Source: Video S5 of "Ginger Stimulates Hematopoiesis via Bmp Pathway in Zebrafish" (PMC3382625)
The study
The authors expose zebrafish embryos to ginger extract or its component 10-gingerol, with or without inhibitors of Bmp signalling, and examine blood formation, including after chemically induced anaemia.

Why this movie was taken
It belongs to a set used to count circulating red cells. A living, anaesthetised Tg(gata1:dsRed) zebrafish was filmed at 6 days post-fertilization by fluorescence microscopy. It had been given phenylhydrazine (0.5 µg/ml, used to induce haemolytic anaemia) from 33 to 48 hours post-fertilization, then washed. No ginger compound is listed, so it is the comparison for a 10-gingerol-treated fish (Video S6). Bright signal is dsRed in erythroid cells, shown in grey. Single panel of the tail region, including the caudal artery (part of the dorsal aorta); no labels, and orientation is not stated. 100 frames in 2.5 s (40 frames/s); the filmed area is given as 327 x 246 µm. Identified by file order and caption; the caption wording of Videos S5 and S6 may have been exchanged, so the treatment is slightly uncertain.

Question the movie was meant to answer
How many dsRed cells pass through this stretch of the caudal artery, and how fast do they move?

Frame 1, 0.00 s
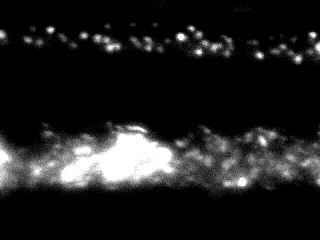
The blood system of a larval zebrafish tail is on view about four days after phenylhydrazine was washed out. That drug oxidises haemoglobin and lyses red cells, so the larva must rebuild its supply. Gata1 drives the erythroid programme, and its promoter here labels red cells and their precursors with dsRed. The heart normally pumps these nucleated cells tailward through the caudal artery, and they return through the caudal vein. Around that vein lies the caudal haematopoietic tissue, the niche where zebrafish blood stem cells expand in early larvae (PMC6422921).

The caudal artery probably runs along the dorsal edge of the broad labelled band, where one streaked cell lies just above the brightest mass. The band itself is probably the vein plexus and haematopoietic tissue; its saturated mass suggests crowded erythroid cells, either a precursor cluster or pooled blood, and saturation hides individual cells. The row of separate, roundish cells lies dorsal to a wide unlabelled gap that is probably the notochord, so these are more likely promoter-active cells of the spinal cord than blood.

One frame gives density, not flow. The coming frames will show how many cells pass and how fast, and so the red-cell delivery against which the 10-gingerol-treated fish is compared.

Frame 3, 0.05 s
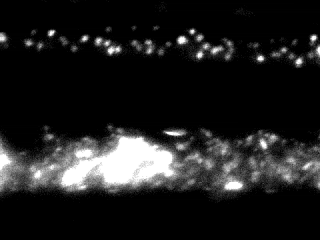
A red cell is racing through a vessel just above the haematopoietic tissue. It covers about 38 µm in 0.05 s, roughly 0.75 mm/s, and its streaked shape is mainly motion blur during exposure. That speed fits heart-driven arterial flow, so this narrow path is probably the caudal artery and the cell is heading tailward. Along the opposite edge of the band, another bright cell moves the other way at about a quarter of that speed, probably returning through the vein.

The dorsal row of round cells keeps its spacing and only shares the whole field's slight drift. That supports a fixed population, probably promoter-active cells of the spinal cord, with the unlabelled notochord filling the gap, so they should not be counted as circulating blood.

The saturated mass also stays put, favouring resident precursors or stalled cells over flowing blood. Only one obvious arterial cell is seen here, too few to judge anaemia.

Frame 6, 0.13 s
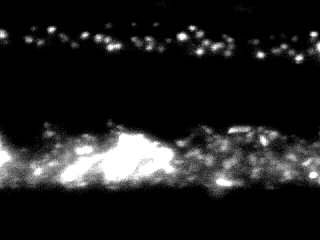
The heart is driving the same red cell on through the caudal artery. It covers another 66 µm or so in 0.075 s, a little under 0.9 mm/s, so it has not slowed since the last note. Its steps are nearly even, so no clear pulse shows in this interval, which is probably only a fraction of a heartbeat. No second obvious cell follows it, so plasma fills most of the visible artery. That could reflect anaemia, but it could also be chance spacing between cells.

The cell along the opposite edge keeps returning at about 0.14 mm/s, roughly a sixth of the arterial speed. A second bright cell now enters behind it from the tail side, which strengthens the reading of this edge as venous return. Slower flow is expected where blood spreads through the wider, branching vein plexus. The crowded haematopoietic mass and the dimmer cells beside it stay in place, so they still look resident or stalled.

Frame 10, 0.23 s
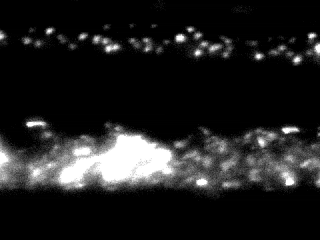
The caudal artery is probably past the peak of a heartbeat, because blood flow in it is slowing. The red cell followed since the start now covers only about 55 µm in 0.1 s, averaging roughly 0.55 mm/s against almost 0.9 mm/s before. Most of the drop comes early, and its motion streak shortens. Its path relative to the tissue stays nearly straight, because the apparent arch is mostly the whole tail shifting, so a bend in the vessel is an unlikely reason for the slowing.

A second arterial cell enters at 0.18 s and reaches about 0.65 mm/s, somewhat faster than the first but still below the earlier speed, which favours slowing along the whole vessel. The cells are about 260 µm apart, so bright cells remain sparse in the artery here, consistent with anaemia but not proof of it.

The two venous cells travel back at roughly 0.17 and 0.2 mm/s, essentially as before once the tail's own drift is removed, so the arterial slowing has no visible counterpart in the vein. The saturated haematopoietic mass stays in place.

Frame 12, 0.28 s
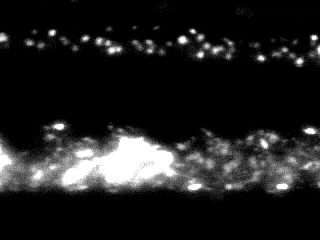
The heart is probably between ejections, with the pressure wave fading along the caudal artery. Both arterial red cells slow together: the leading one now averages about 0.35 to 0.4 mm/s, and the follower falls from about 0.65 to a little under 0.5 mm/s, with shorter motion streaks. They are some 260 µm apart, so a local feature of the vessel cannot explain a slowing that both share. Forward flow continues without stalling. Elastic recoil of the upstream vessels probably helps to sustain it.

The two bright venous cells keep returning at roughly 0.2 mm/s relative to the tissue. The artery has therefore fallen to only about twice venous speed, which shows how much less the vein's flow varies.

No third obvious arterial cell has entered. Two very faint erythroid cells can just be made out, one passing over the saturated mass and one behind the leading cell; they may hold little dsRed or lie out of focus. Bright-cell delivery remains sparse, while the saturated mass stays put.

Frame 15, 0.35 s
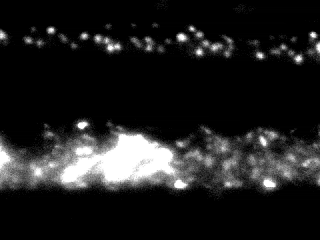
The larva's arterial flow is probably still running down between heartbeats, now at a low but continuous level. The second red cell averages about 0.34 mm/s relative to the tissue, against a little under 0.5 mm/s before. Its steps are fairly even, so blood keeps moving tailward without stalling or reversing. Stored pressure in the upstream vessels probably sustains it, although no new ejection is visible yet.

The leading cell leaves the field after 0.30 s, and no third obvious cell enters behind the second. One bright erythroid cell then occupies this arterial stretch, with the two very faint cells still drifting tailward ahead of it, so delivery stays sparse.

The two venous cells do not follow the artery down: the leading one holds about 0.2 mm/s and the rear one about 0.17. Venous return is thus steadier than arterial flow, as expected where blood spreads through a plexus. The haematopoietic mass stays in place.

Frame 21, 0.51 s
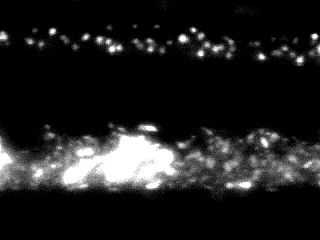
The heart has probably ejected again, and the new pressure wave is now reaching the tail. The one obvious red cell in the caudal artery first coasts at about 0.3 mm/s, the slowest arterial flow so far, then speeds up steadily from about 0.40 s to roughly 0.6 mm/s, its motion streak lengthening. It does so beside and over the haematopoietic mass, well upstream of the stretch where the first cell slowed, so these changes follow time rather than one place in the vessel, as a flow pulse would. Flow stayed forward throughout the low phase. From fast flow near 0.1 s to this renewed rise, the beat probably lasts around 0.4 to 0.5 s, plausible for a larval heart, though the next peak is still to come.

The two venous cells return at about 0.2 and 0.17 mm/s without a matching surge. No obvious new arterial cell follows, so this beat's flow has so far brought mostly plasma into view.

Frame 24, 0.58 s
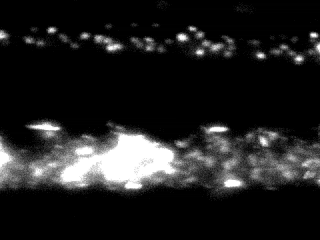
The heart's new pressure wave reaches its peak in the tail and begins to fade. The red cell over the haematopoietic mass accelerates to about 1.0 to 1.1 mm/s near 0.55 s, at least matching the first peak; its motion streak is longest at 0.53 to 0.55 s and shortens by 0.58 s. With fast flow also near 0.1 s, the beat period is probably about 0.45 s, or roughly 130 beats per minute.

This ejection also brings more red cells. At least one, and probably two closely spaced, enter the artery from upstream from 0.53 s, forming a long, partly overlapping streak that slows with the cell ahead. The last note's "mostly plasma" therefore described only the early part of the beat, and arterial spacing is uneven.

The leading venous cell quickens from about 0.2 to 0.3 mm/s close to the arterial peak, as it starts along the outer edge of the saturated mass. The rear one stays near 0.17 mm/s, so a narrower lane beside the mass may explain this as well as a pulse reaching the vein. The haematopoietic mass stays in place.

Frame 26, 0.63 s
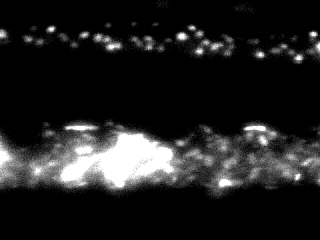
The pressure wave from this heartbeat is easing in the caudal artery, but flow remains fast. The leading red cell averages about 0.75 mm/s, down from roughly 1.0 mm/s at the peak. Blood upstream moves with it: the trailing signal advances at a similar rate, keeping a gap near 180 µm. The trailing streak is about 34 µm long against about 22 µm for the leader. Since both travel at similar speed, motion blur alone cannot explain the difference, so it is probably two closely following cells, a doublet that could be undercounted as one.

Venous return stays brisk beside the haematopoietic mass, with the leading cell at about 0.28 mm/s until it merges with the saturated signal, which hides whether it passes over or through it. The rear cell, still near the stationary cell, averages only about 0.17 mm/s. A third bright cell is drifting headward from the tail side at a little over 0.2 mm/s. The three cells differ at the same moment, which points to lanes of different speed in the plexus as much as to a shared pulse.

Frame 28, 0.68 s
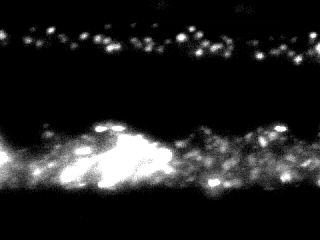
The heartbeat's pressure wave is running down in the caudal artery while venous return barely changes. The leading red cell averages about 0.5 mm/s, down from about 0.75, and its motion streak shortens from about 22 to 13 µm. Slower flow also resolves the trailing streak into two erythroid cells nearly 20 µm apart, now over the haematopoietic mass. This confirms the suspected doublet, so four bright arterial cells have been seen so far besides the two very faint ones, arriving unevenly. The pair moves at roughly 0.55 to 0.6 mm/s, so the slowing is shared along the vessel, as in the previous beat.

Three venous cells travel headward at about 0.28, 0.17 and 0.24 mm/s, and the newest keeps moving, confirming that it is circulating. They hold these different speeds while arterial flow falls, so the vein is largely shielded from the beat here. The leading venous cell is probably the bulge sliding along the mass's outer edge, so it appears to skirt the crowded cells rather than lodge among them.

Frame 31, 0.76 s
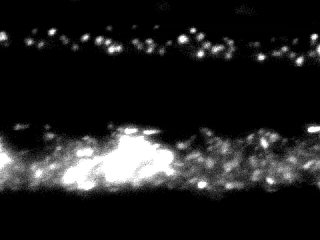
The caudal artery is still running down after the heartbeat's pressure wave, and more slowly than before. The leading red cell averages about 0.45 mm/s as it reaches the tailward edge of the field. The doublet eases to roughly 0.4 to 0.45 mm/s, with fairly even steps. Flow stays forward, as in the first beat's run-down, which again suggests stored pressure upstream. The pair stays close to 20 µm apart, so its two cells are still riding at the same speed, and nothing yet shows whether they are carried separately or stuck together.

A fifth arterial cell, much dimmer, enters from upstream at 0.73 s and moves at a similar speed. It may hold less dsRed or lie out of focus; such cells are easily missed in a count.

Three venous cells return headward at about 0.25, 0.17 and 0.23 mm/s. The leading one clears the main bulk of the haematopoietic mass along its outer edge, supporting the view that it passes the crowded cells without lodging. The mass itself stays in place.

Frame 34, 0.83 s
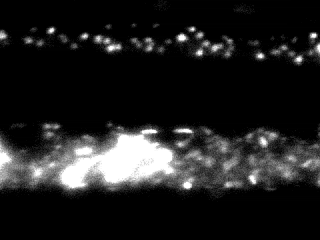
Arterial flow reaches the low part of its cycle, with no new upstroke yet. The doublet has split: its front cell averages about 0.45 mm/s, while the rear cell covers only about 0.25 mm/s, widening their gap from about 20 to 35 µm. Two neighbours on the same pulse probably differ because the rear one rides nearer the vessel wall, where flow is slower. Their parting shows that they were not stuck together.

The earlier leader leaves by 0.81 s. The dim fifth cell continues at nearly 0.5 mm/s before easing, and a still fainter sixth follows from 0.81 s, so arterial cells now arrive more closely than in the first beat.

The two rear venous cells return at about 0.2 mm/s. The leading one apparently merges with a smaller saturated patch headward of the main mass, which hides its path.

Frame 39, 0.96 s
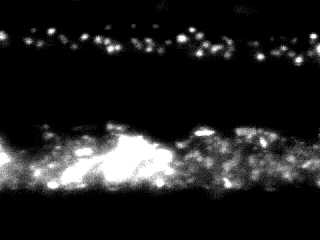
The heart's third pressure wave is now reaching the tail. Both cells of the former doublet stay slow until about 0.88 s, the rear one at roughly 0.3 mm/s, then accelerate together to about 0.65 mm/s. The two dim cells upstream also speed up, showing that the pulse is shared along the artery. Matching this rise to the previous one gives a beat of about 0.45 to 0.5 s, in line with the earlier peak-to-peak estimate.

The doublet's gap widens from about 35 to 40 µm, then stays steady, so these cells now probably ride in similarly fast flow.

The two rear venous cells still return at about 0.2 mm/s, without sharing the arterial surge. The leading one probably emerges headward from the smaller saturated patch, whose rounded end shrinks as a separate cell appears. It therefore seems to have passed by rather than lodged.

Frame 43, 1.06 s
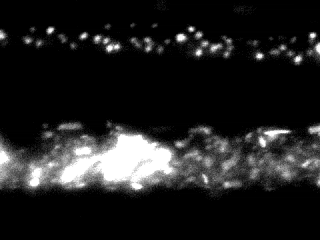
The heart's third pressure wave peaks in the caudal artery at about 1.0 to 1.03 s and then begins to ease. A seventh arterial red cell, moderately bright, enters from upstream at 1.01 s at roughly 1.1 mm/s, then slows to about 0.95 as its motion streak shortens. The previous peak was near 0.55 s, so the beat lasts about 0.46 s, again close to 130 per minute.

The two dim cells also reach about 1.0 mm/s, but the former doublet averages only about 0.75 mm/s on the same pulse, its gap steady near 41 µm. The new and dim cells probably ride nearer the fast centre of the vessel, so one cell's speed does not give the whole artery's flow. The front doublet cell reaches the tailward edge of the field.

Of the three venous cells, the middle one rises from about 0.2 to 0.3 mm/s and the one behind it begins to quicken too, while the leading one stays below 0.2. A damped pulse could reach the first two, but the middle one is also entering the stretch beside the mass where the earlier cell sped up. The haematopoietic mass stays in place.

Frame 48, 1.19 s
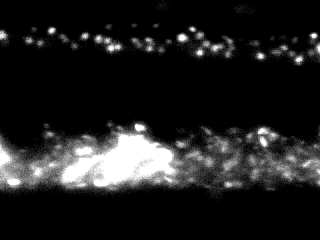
The third pressure wave is running down in the caudal artery while venous return stays brisk, repeating the pattern of the previous beat. The seventh red cell slows from about 0.7 to 0.4 mm/s as it passes over the haematopoietic mass, and its motion streak shrinks to a compact, single cell. The rear cell of the former doublet slows similarly before leaving by about 1.16 s. The dim cells ahead also lose speed, so the whole vessel is decelerating. No obvious new arterial cell enters, so this beat has added only one clear cell so far.

The seventh cell also brightens unevenly along its streak before shining steadily. It may be tumbling, since fish red cells are flattened, or moving into focus, so brightness is a poor guide to its dsRed content.

Two venous cells return at about 0.3 mm/s, one sliding along the outer edge of the stationary mass. The leading one manages only about 0.17, so branches or lanes of the plexus probably carry blood at different speeds.

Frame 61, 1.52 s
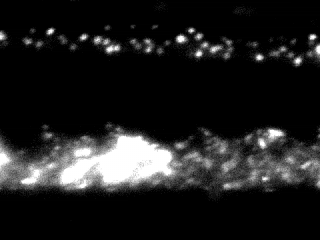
The heart completes another low phase, and its fourth pressure wave reaches the tail and peaks. The seventh red cell coasts past the haematopoietic mass at only 0.25 to 0.27 mm/s until about 1.36 s, among the slowest arterial flow so far, but always forward. It then accelerates sharply, to roughly 0.75 mm/s between 1.41 and 1.46 s, its motion streak lengthening. By 1.52 s it has eased to about 0.55. The previous peak was just after 1.0 s, so the beat is again a little over 0.4 s.

Ahead of it, both dim cells creep tailward at about 0.2 to 0.25 mm/s; one leaves just before the surge and the other is swept out with it by 1.44 s. A very faint cell between them and the seventh cell also leaves. No obvious cell enters upstream, so this pulse has so far delivered mostly plasma, and red cells still arrive unevenly.

A fourth bright venous cell enters from the tail side and slows from about 0.18 to 0.1 mm/s, perhaps by entering a slower branch of the plexus. Two others continue headward past the stationary mass.

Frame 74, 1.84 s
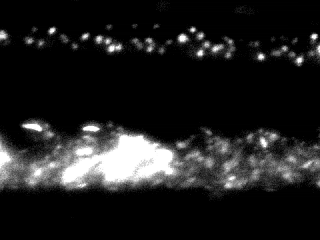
The heart's fourth pressure wave runs down, and red cells now arrive late in the beat. The seventh red cell leaves tailward by about 1.62 s, slowing from roughly 0.5 to 0.4 mm/s. A bright eighth cell is in the artery by 1.67 s and decelerates from about 0.47 to 0.35 mm/s as its motion streak shortens; its last step is near 0.4, too small a rise to call the next upstroke. The earlier "mostly plasma" therefore described only the surge.

A ninth cell enters by 1.79 s and advances at about 0.55 mm/s, closing on the eighth, now some 60 µm ahead. It probably rides nearer the vessel centre, as unequal doublet speeds suggested earlier.

The leading venous cell exits headward at just over 0.2 mm/s, while the fourth averages only about 0.1, again suggesting different lanes in the plexus. Another probably slips past the edge of the stationary haematopoietic mass and reappears beyond it.

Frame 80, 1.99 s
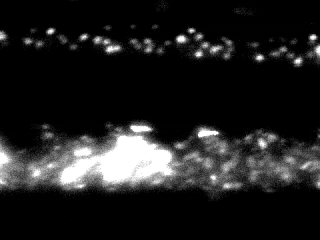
The heart's fifth pressure wave sweeps through the tail artery, peaks near 1.92–1.94 s and is fading by 1.99 s. The eighth and ninth red cells share it: the leader rises from about 0.73 to 0.86 mm/s, then falls to roughly 0.7, while the follower reaches nearly 0.9 before dropping to about 0.6. The previous peak was near 1.45 s, so the beat still lasts 0.45–0.5 s.

The ninth cell does not keep closing on the eighth; their gap widens from about 60 to 69 µm, which weakens the idea that it rides nearer the vessel centre. It turns from a thin, bright profile into a broad, dimmer one and back, which favours tumbling of a flattened cell over changing dsRed content.

No obvious new arterial cell enters, so this surge mainly moves cells that arrived late in the last beat. A venous cell still creeps headward at about 0.1 mm/s, without a clear delayed rise yet, and the haematopoietic mass stays in place.

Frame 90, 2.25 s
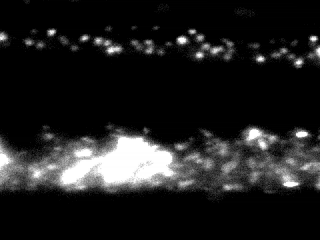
The heart is between ejections again, and arterial flow runs down from the fifth pressure wave without stopping or reversing. The eighth red cell slows from about 0.6 to 0.25 mm/s, and the ninth from roughly 0.6 to 0.25, so the whole vessel is decelerating. The previous peak was near 1.93 s, so the low phase falls where the 0.45–0.5 s beat predicts, with no new upstroke yet.

The follower now gains on the leader, their gap shrinking from about 69 to 49 µm. The last note made too much of one widening: cells probably shift between faster and slower lanes. Behind them a very faint cell follows, slowing from about 0.75 to 0.2 mm/s as it crosses the haematopoietic mass; it shows the same run-down but is easily missed. No bright new arterial cell enters, so plasma again fills much of the vessel.

A fifth bright venous cell enters from the tail side by about 2.12 s and settles at 0.22 to 0.24 mm/s. The older one still creeps at about 0.1 at the same time, probably in a slower branch. The haematopoietic mass stays in place.

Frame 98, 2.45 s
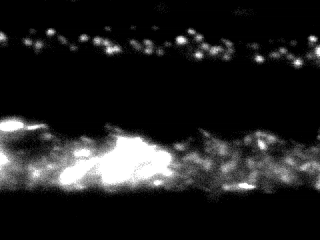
The heart's sixth pressure wave reaches the tail artery and brings a fresh group of red cells. The ninth cell first creeps at about 0.25 mm/s, then accelerates to roughly 0.7 mm/s by 2.35 s, its motion streak lengthening before it follows the eighth out tailward. The very faint cell behind it surges too, from about 0.2 to nearly 0.8 mm/s, so the upstroke is shared and comes when the 0.45–0.5 s beat predicts.

From 2.42 s a thin cell enters upstream at about 0.75 mm/s, with a broader, brighter signal close behind. The two profiles probably show flattened cells edge-on and more face-on, though the broad one could hide a closely spaced pair. At least eleven bright or dim arterial cells, plus four very faint ones, have now been seen in about 2.5 s, at roughly 0.2–1.1 mm/s. Delivery looks sparse and clustered, but anaemia cannot be judged without untreated fish.

A dim cell also descends past the spinal cord row, probably in a venous intersegmental vessel. The fifth venous cell holds about 0.23 mm/s without sharing the arterial surge, and the slower one probably reaches the edge of the stationary haematopoietic mass.

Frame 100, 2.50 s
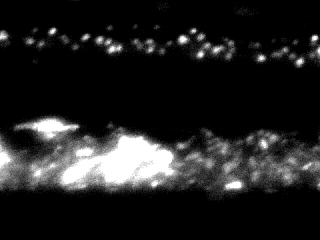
The heart's sixth pressure wave carries a cluster of at least three red cells along the caudal artery, now probably just past its peak. The thin cell in front eases to about 0.65 mm/s. The broad cell behind slows from roughly 0.85 to 0.75 but still catches it, so their profiles overlap. A dimmer twelfth cell appears by 2.47 s at about 0.8 mm/s and closes up behind the broad one. The cells move unequally on one pulse, probably because they ride in different lanes; overlap does not show they adhere, but it makes undercounting easy.

The fifth venous cell still returns at about 0.23 mm/s, and the slower one creeps at 0.1 or less along the mass's edge without lodging. The saturated mass remains in place. The dim intersegmental cell has passed ventral to the spinal cord row, so some blood also loops through the segmental vessels.

At least twelve bright or dim arterial cells over 2.5 s, about five per second, plus four very faint ones, is the delivery to compare with the other fish. It comes in clusters, so such a short count is imprecise.

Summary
The heart drives plasma and gata1:dsRed red cells tailward through the caudal artery, and red cells return headward, usually more slowly, through the vein plexus beside the caudal haematopoietic tissue. Arterial cells move in pulses: fast flow near 0.1 s, peaks near 0.55, 1.0, 1.43 and 1.93 s, and a sixth wave from about 2.35 s. The beat is about 0.46 s, or 130 per minute, slower than the mean 186–212 per minute reported for anaesthetised larvae of 3–4 days (PMC9251365); deeper anaesthesia, cooler water or the fish's condition could each contribute. Between ejections, arterial cells slow to 0.2–0.3 mm/s but never visibly stop or reverse, probably because elastic vessels upstream release stored pressure. Venous cells travel at about 0.1–0.3 mm/s with little trace of the beat.

Red cells arrive unevenly: only two bright ones by 0.5 s, a doublet at 0.53 s, two dim cells at 0.73–0.81 s, singles near 1.0 and 1.65–1.79 s, then a cluster from 2.42 s. The saturated haematopoietic mass stays in place while venous cells pass it.

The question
At least twelve bright or dim dsRed cells appear in the caudal artery over 2.5 s, about five per second or two per beat, plus four very faint ones that a count by eye would miss. One is present at the start, and the last three have not left the field by the end. Speeds range from about 0.2 to 1.1 mm/s with the heartbeat, typically around 0.5. Speed is well supported, but the count is a minimum. Fast and slow passage show at 0.00 and 0.35 s, the doublet and a dim cell at 0.76 s, and overlapping cells at 2.50 s; at 1.52 s the artery is nearly empty. In the paper's untreated fish of the same age (Video S2) dsRed signal fills roughly three quarters of the artery over time, against about an eighth here and about 30% in Video S6. That fits persisting anaemia here and more circulating cells in the other drug-exposed fish, but each is one fish at its own exposure and the S5/S6 captions may be exchanged, so no treatment effect is established.

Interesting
1. Round dsRed cells dorsal to the presumed notochord never circulate. They may be spinal neurons in which the gata1 promoter fragment is active; similar stationary cells lie at the same level in another phenylhydrazine fish (Video S3). Location is fairly convincing, identity less so. Co-imaging with a neuronal reporter such as HuC, plus gata1 in situ hybridisation, would test this and show whether automated counts must exclude them.

2. The saturated mass could be expanding erythroid precursors, consistent with recovery from haemolysis, or stalled blood. Its fixed outline does not separate these, and saturation would hide movement inside it; I lean weakly toward precursors. Lower-exposure confocal imaging, proliferation labelling, a thrombocyte reporter and time-lapse of cell release could.

3. Venous speed seems to depend more on place than on the beat. Cells run at about 0.25–0.3 mm/s along the outer edge of the mass and mostly near 0.2 elsewhere, while one creeps at about 0.1 throughout later beats; averaged over cells, the beat changes venous speed by only about 0.01–0.02 mm/s. The plexus may damp the pulse almost fully, with narrow and slow lanes setting local speed. I am moderately sure, as few cells were tracked. Longer recordings in a fish with labelled endothelium, with heartbeat recorded, could separate lane width from delay branch by branch.

